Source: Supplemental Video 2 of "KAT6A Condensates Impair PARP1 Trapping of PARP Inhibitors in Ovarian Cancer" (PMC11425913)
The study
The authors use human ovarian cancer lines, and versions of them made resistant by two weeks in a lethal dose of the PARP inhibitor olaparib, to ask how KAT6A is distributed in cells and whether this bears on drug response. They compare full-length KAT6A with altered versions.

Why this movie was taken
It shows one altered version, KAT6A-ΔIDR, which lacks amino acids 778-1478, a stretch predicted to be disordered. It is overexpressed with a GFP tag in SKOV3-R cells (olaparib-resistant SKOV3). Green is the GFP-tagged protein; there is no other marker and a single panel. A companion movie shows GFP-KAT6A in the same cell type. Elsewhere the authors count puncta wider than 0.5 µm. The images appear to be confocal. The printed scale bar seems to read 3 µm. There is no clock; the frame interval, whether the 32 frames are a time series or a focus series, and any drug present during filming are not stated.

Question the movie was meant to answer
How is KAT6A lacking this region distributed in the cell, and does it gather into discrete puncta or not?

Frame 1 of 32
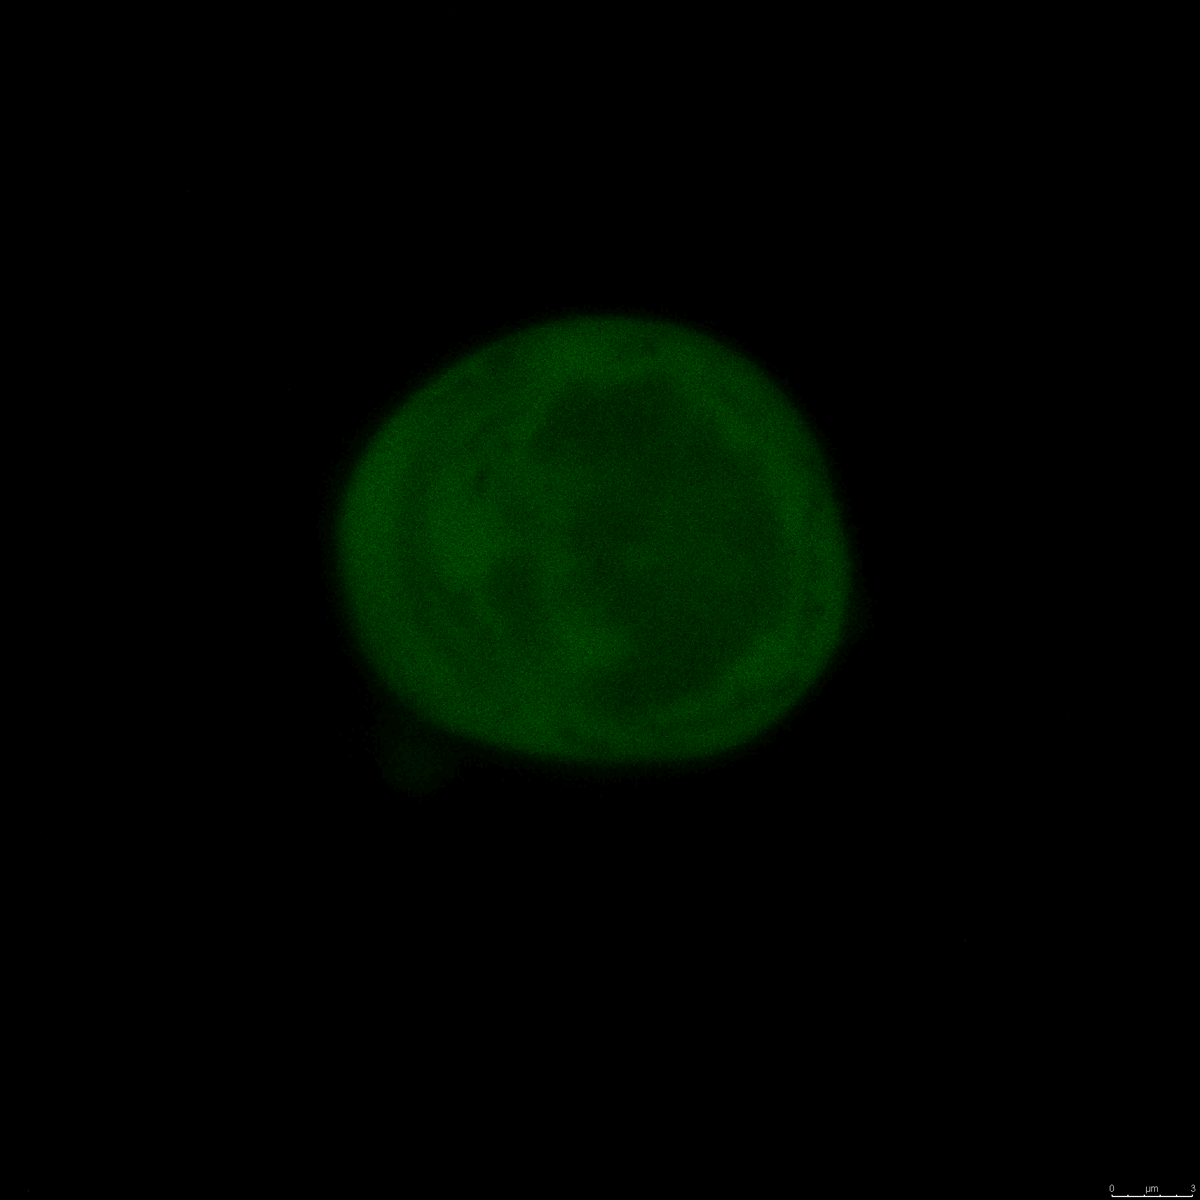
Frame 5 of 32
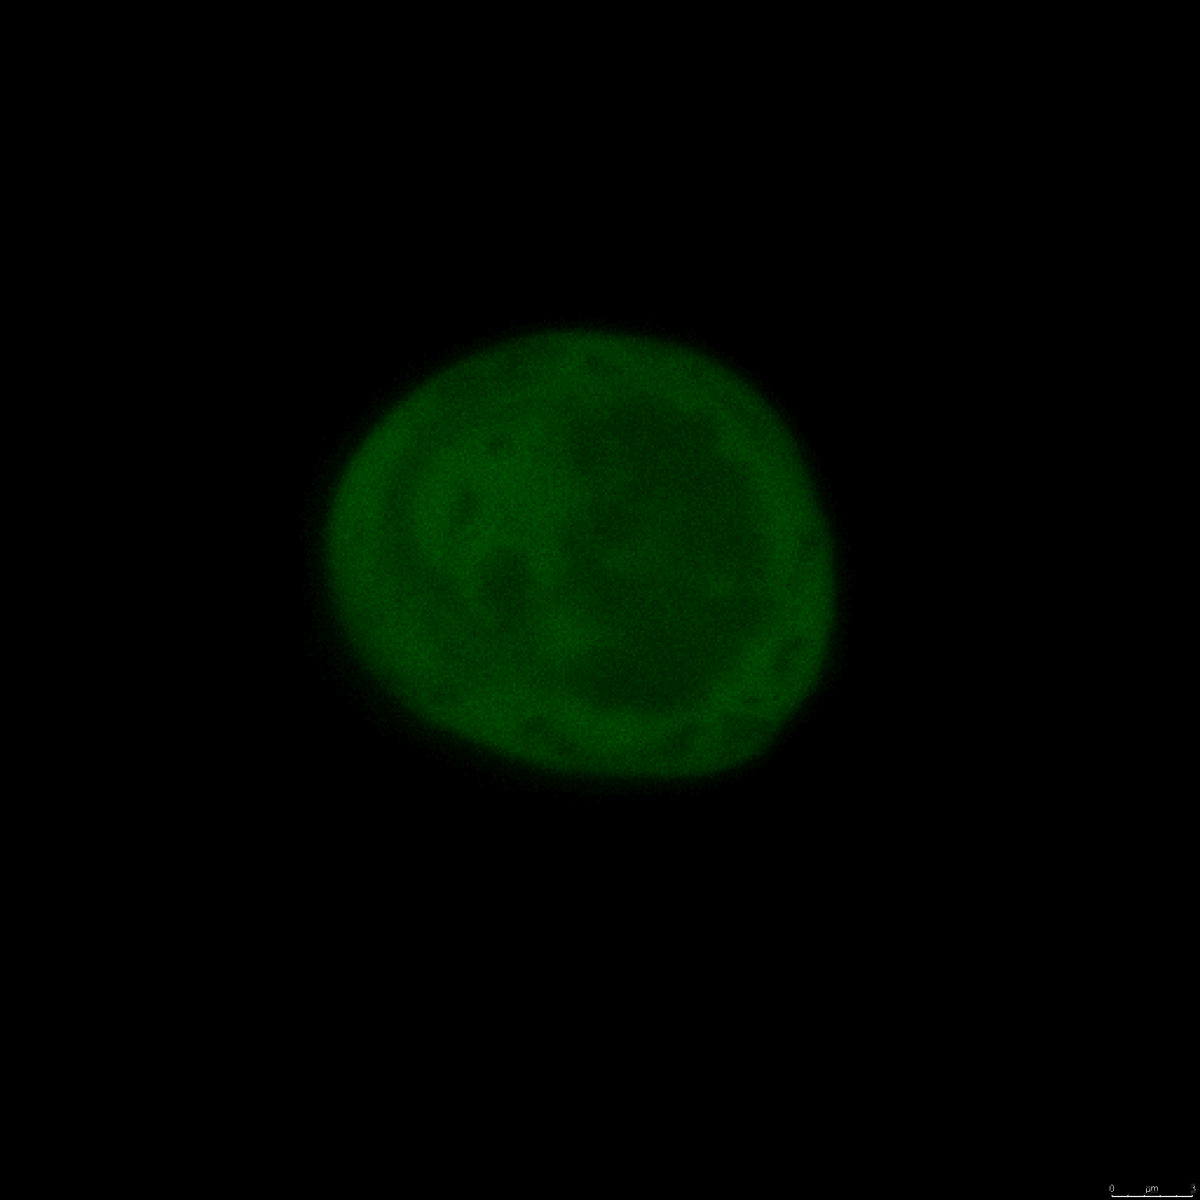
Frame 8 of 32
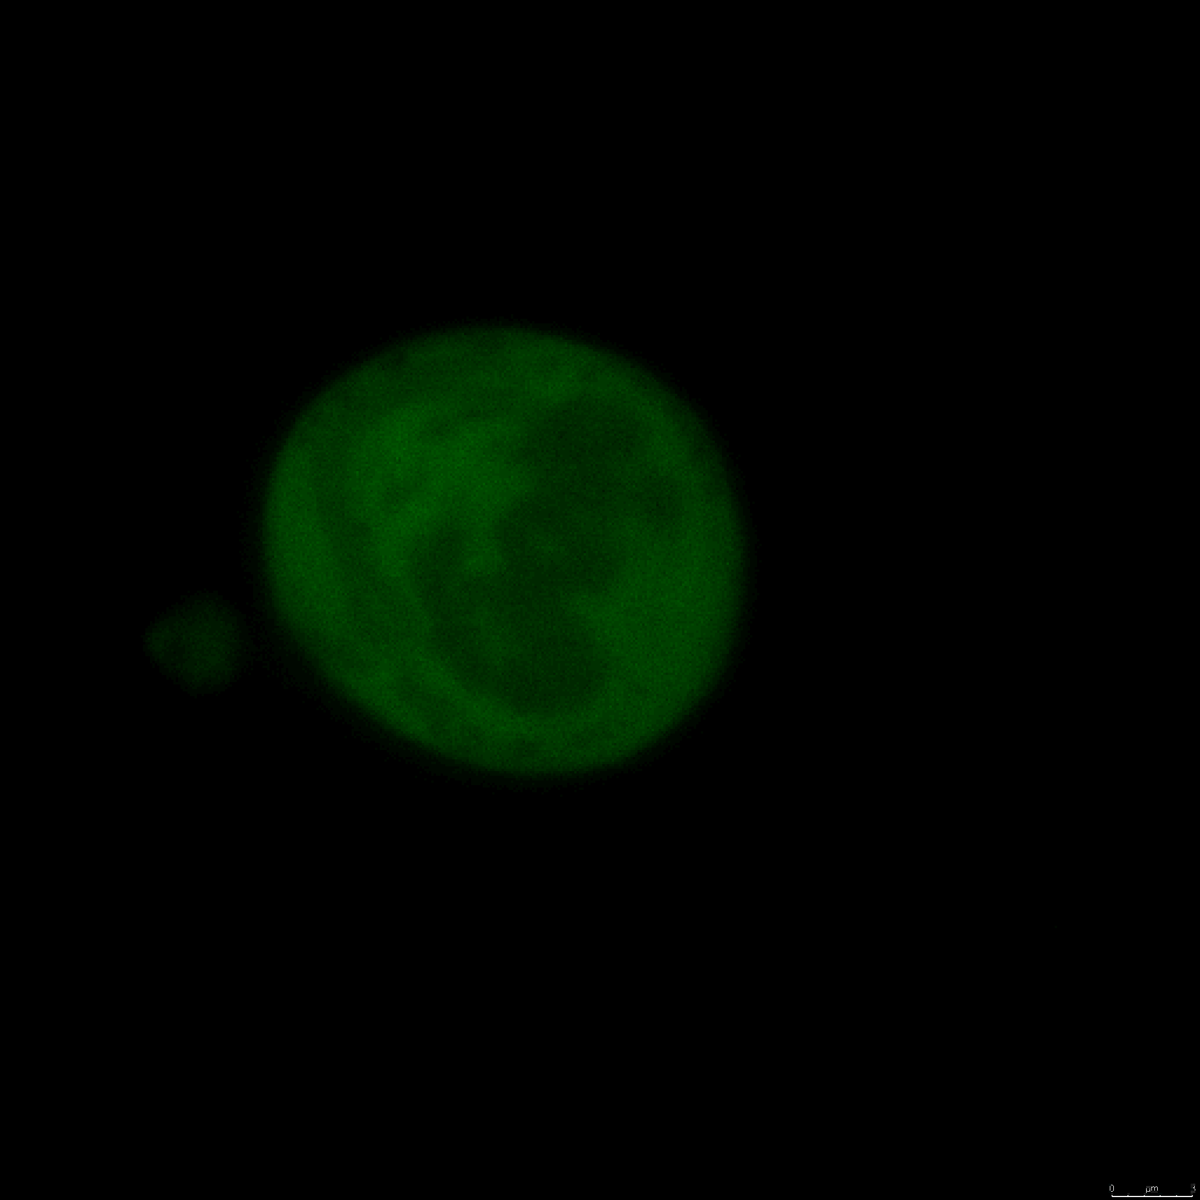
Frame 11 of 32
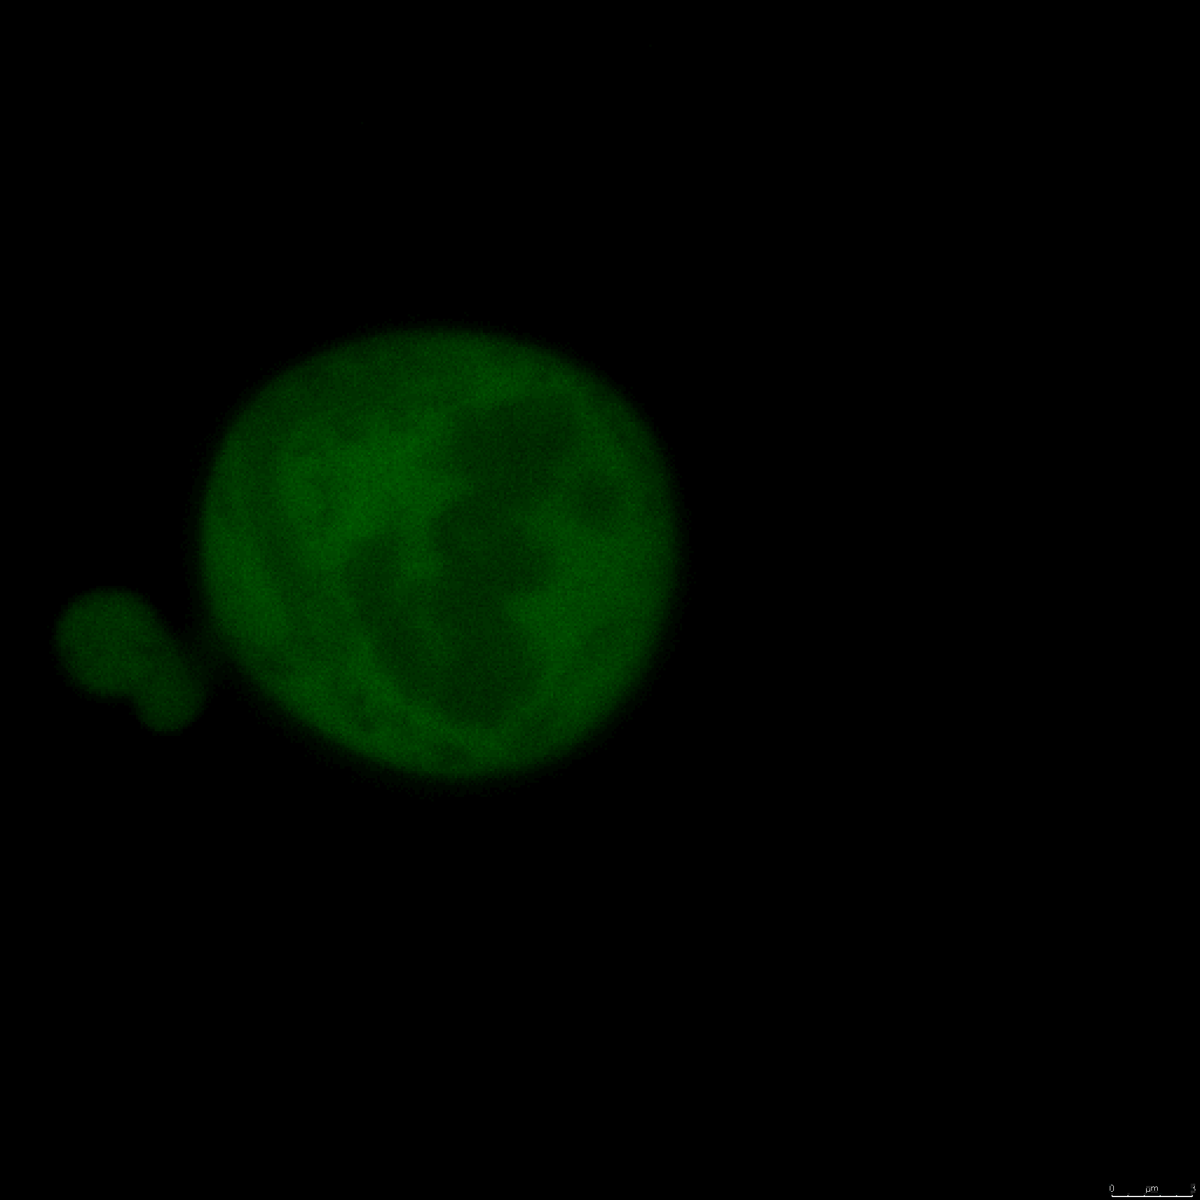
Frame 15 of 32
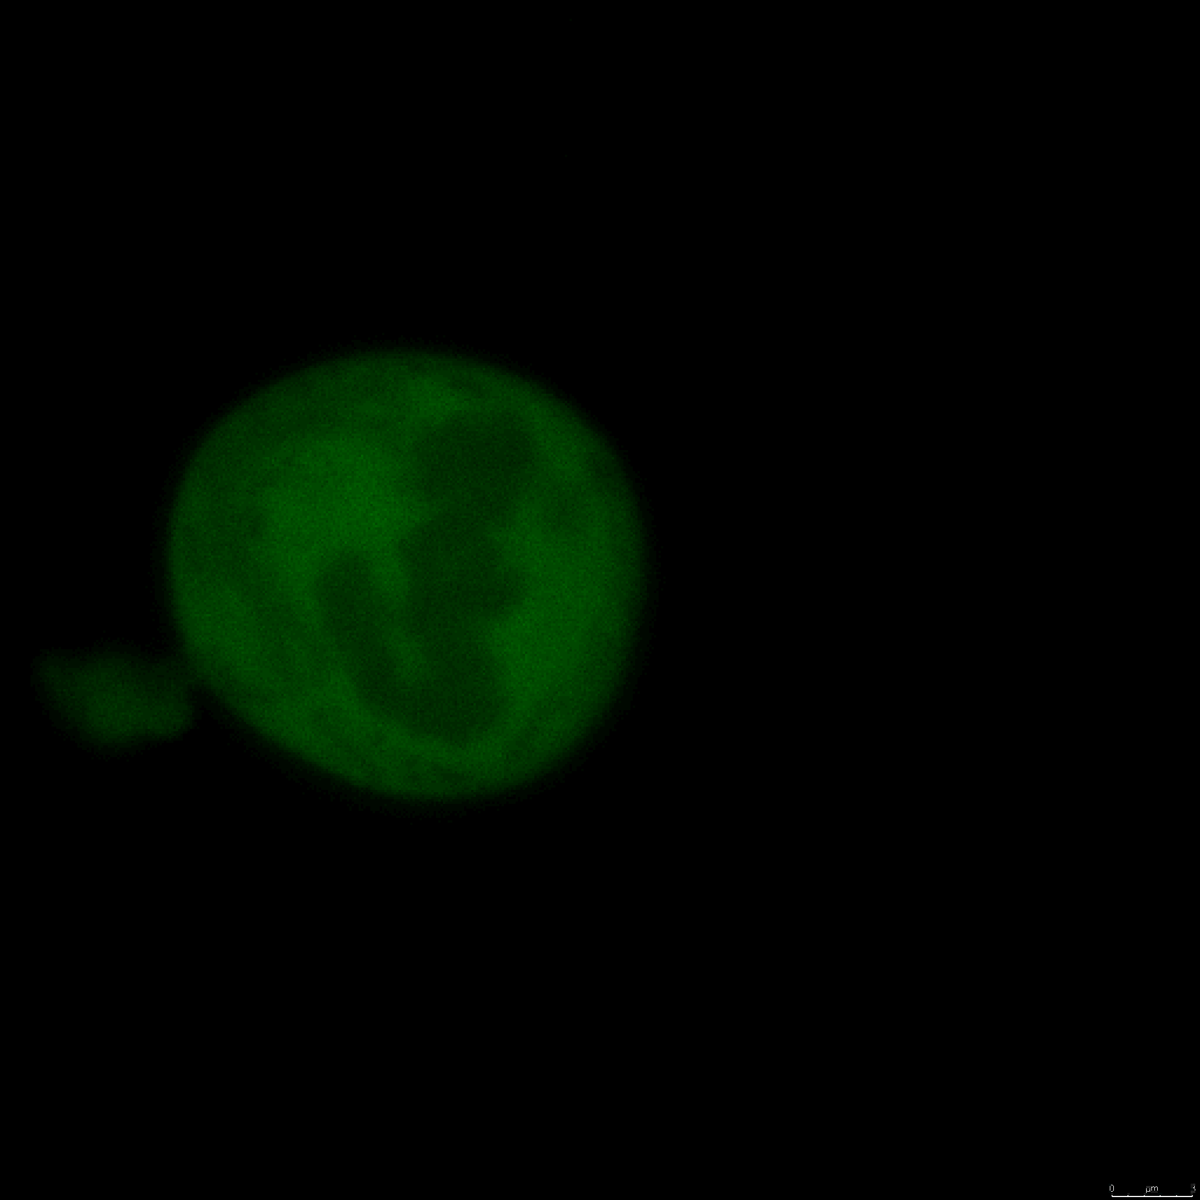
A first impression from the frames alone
The cell chosen to show loss of puncta appears to be mitotic, so cell-cycle stage could explain the diffuse pattern. Seen: a rounded cell with no discrete bright punctum. A fingered mass without a smooth rim excludes the protein, and by frames 20-32 it looks like a plate with smooth cytoplasm on both faces. Known: mitosis opens the nucleus and dissolves many nuclear condensates. Inference: in this cell, deletion of 778-1478 and mitosis predict the same diffuse signal. The background describes only the deletion, so this is an unstated confounder that limits what the movie can show.

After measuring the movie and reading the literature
The no-puncta example cell appears to be dividing
The single cell filmed to show that shortened KAT6A makes no droplets looks like a cell in mid-division, a stage when some other nuclear droplets dissolve anyway, so this movie alone cannot show that the missing segment is the cause, although fixed non-dividing cells in the paper do support that claim.

KAT6A's disordered stretch is proposed to drive nuclear droplets, and this movie is the paper's moving example of a cell without them. The first reader noticed that the cell looks mitotic. The pixels agree, for one cell of one. What cannot be tested comes first: there is no DNA or lamin marker, and no full-length KAT6A cell in mitosis, so neither the stage nor the cause is proven.

What is seen is a round body 17-18 µm across, filled with GFP and bearing blebs. Inside is one dark, fingered mass about 14 µm long. It goes from broad and notched in frames 1-6 to a bar about 6 µm wide, with smooth cytoplasm on both faces, banded texture farther out, and no visible nuclear rim. This resembles the negative image of prometaphase or metaphase chromosomes. A lobed interphase nucleus would be expected to hold this construct, because DAPI-stained cells show it concentrated in the nucleus. A swollen nucleus should show a cytoplasmic halo, and none is seen. Against a strong reading, exclusion is modest: log2 mass to whole cell is -0.19 to -0.28.

Bright puncta really are absent. A detector finding 36-47 spots in full-length frames finds 0 or 1 here. It recovers 18-20 of 20 injected half-micron spots at 75-100% local contrast, but only 9 at 50%, so weaker puncta could be missed. It still finds 48 in a full-length frame dimmed to match.

The full-length movie shows two interphase-like nuclei. The pair therefore differs in protein, apparent cell-cycle stage and brightness. The nearest known result is Med1, whose foci fall from about 150 to under 50 in mitosis, and Med15, whose foci dissolve. If full-length KAT6A behaves likewise, which is untested, diffuse signal here is expected with or without the deletion.

The consequence is narrow. The paper's claim rests mainly on Figure 2E,F, where interphase nuclei with the deletion are smooth and about 16% of cells score positive against about 77% for full-length. Video 2, cited alongside, is a poorly matched example. I found no comment on cell-cycle stage of imaged cells in the passages searched, the supplement text or the seven data figures.

Chromosome exclusion is itself ordinary: some factors are excluded in live cells, fixation can cause it, and visible exclusion can coexist with specific binding.

Verdict: observation confirmed in one cell; mitosis very likely; mitosis as a sufficient cause plausible but untested; a caution about one movie. The deciding experiment is full-length and deleted KAT6A with a DNA marker, at matched expression, followed through division.

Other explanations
1. Interphase cell with a lobed nucleus excluding the protein, about 4%. For: exclusion is partial. Against: ΔIDR is nuclear in interphase; no smooth rim; serrated bar with bright notches and holes.
2. The whole green body is a swollen nucleus and the mass a nucleolus, about 2%. For: full-length nuclei reach about 18 x 10 µm. Against: outside the body signal is only 1-3 grey levels, the 2-3 in frame 12 probably from the bleb, and no halo at high gain, although Fig 2E shows one; it carries blebs; the mass is 57-76 µm2 and bar-shaped.
3. Dying, blebbing cell with condensed chromatin, about 2%. For: rounding and blebs. Against: organised texture, stable brightness, plate-like mass. A drug-stressed mitotic cell stays possible.
4. Deletion alone causes the diffuse pattern. Supported in interphase by Fig 2E,F; not separable from mitosis in this cell. Both may act.
5. Lower concentration, from expression or dilution after nuclear envelope breakdown. Compatible; untested.
6. No drug during filming. Full-length KAT6A puncta are fewer without olaparib plus cisplatin (Fig 6B), so filming conditions could matter too; not stated.
7. Dimness hides puncta. Rejected for spots of at least 0.75 contrast; open for weaker or smaller ones.

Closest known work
Nearest: PMC8597291 (opened). Med1 nuclear foci fall from a median of about 150 (46 interphase cells) to under 50 (17 mitotic cells) in U2OS, and GFP-Med15 foci dissolve in mitosis. Same: transcription cofactor with disordered regions, signal more even in mitosis. Differs: not KAT6A, not a deletion mutant. Left as new: only that the one cell filmed for KAT6A-ΔIDR appears to be at that stage.
PMC5156526 (opened): many factors stay on mitotic chromosomes live and PFA causes apparent exclusion; Stat3, Hsf1 and plain HaloTag are excluded live. No KAT6A in the passages read.
PMC10250243 (opened): HSF2 looks excluded live yet keeps site-specific binding.
PMC12457614 (opened): Ikaros leaves chromosomes in prophase; no KAT6A, BRPF or MOZ result.
PMC8621359 (opened): review of phase separation in chromosome behaviour; passages read did not help.
PMC11425913 (source) was the only KAT6A condensate paper returned. PMC9908889 (not opened; abstract): MOZ/MORF winged helices bind CpG DNA.

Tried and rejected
A first puncta detector (threshold 0.15) could not separate spots from texture; replaced by a stricter one with injection and dimming controls. Saturation inside cells not found. A splice between frames 6 and 7 was suspected; correlation 0.80 is the lowest but two other steps are close, so not claimed. The shrinking mass was not read as chromosome congression, since rotation or focus change gives the same. Circularity of full-length nuclei was discarded because the two nuclei were merged in the mask. Supplement images could not be opened.

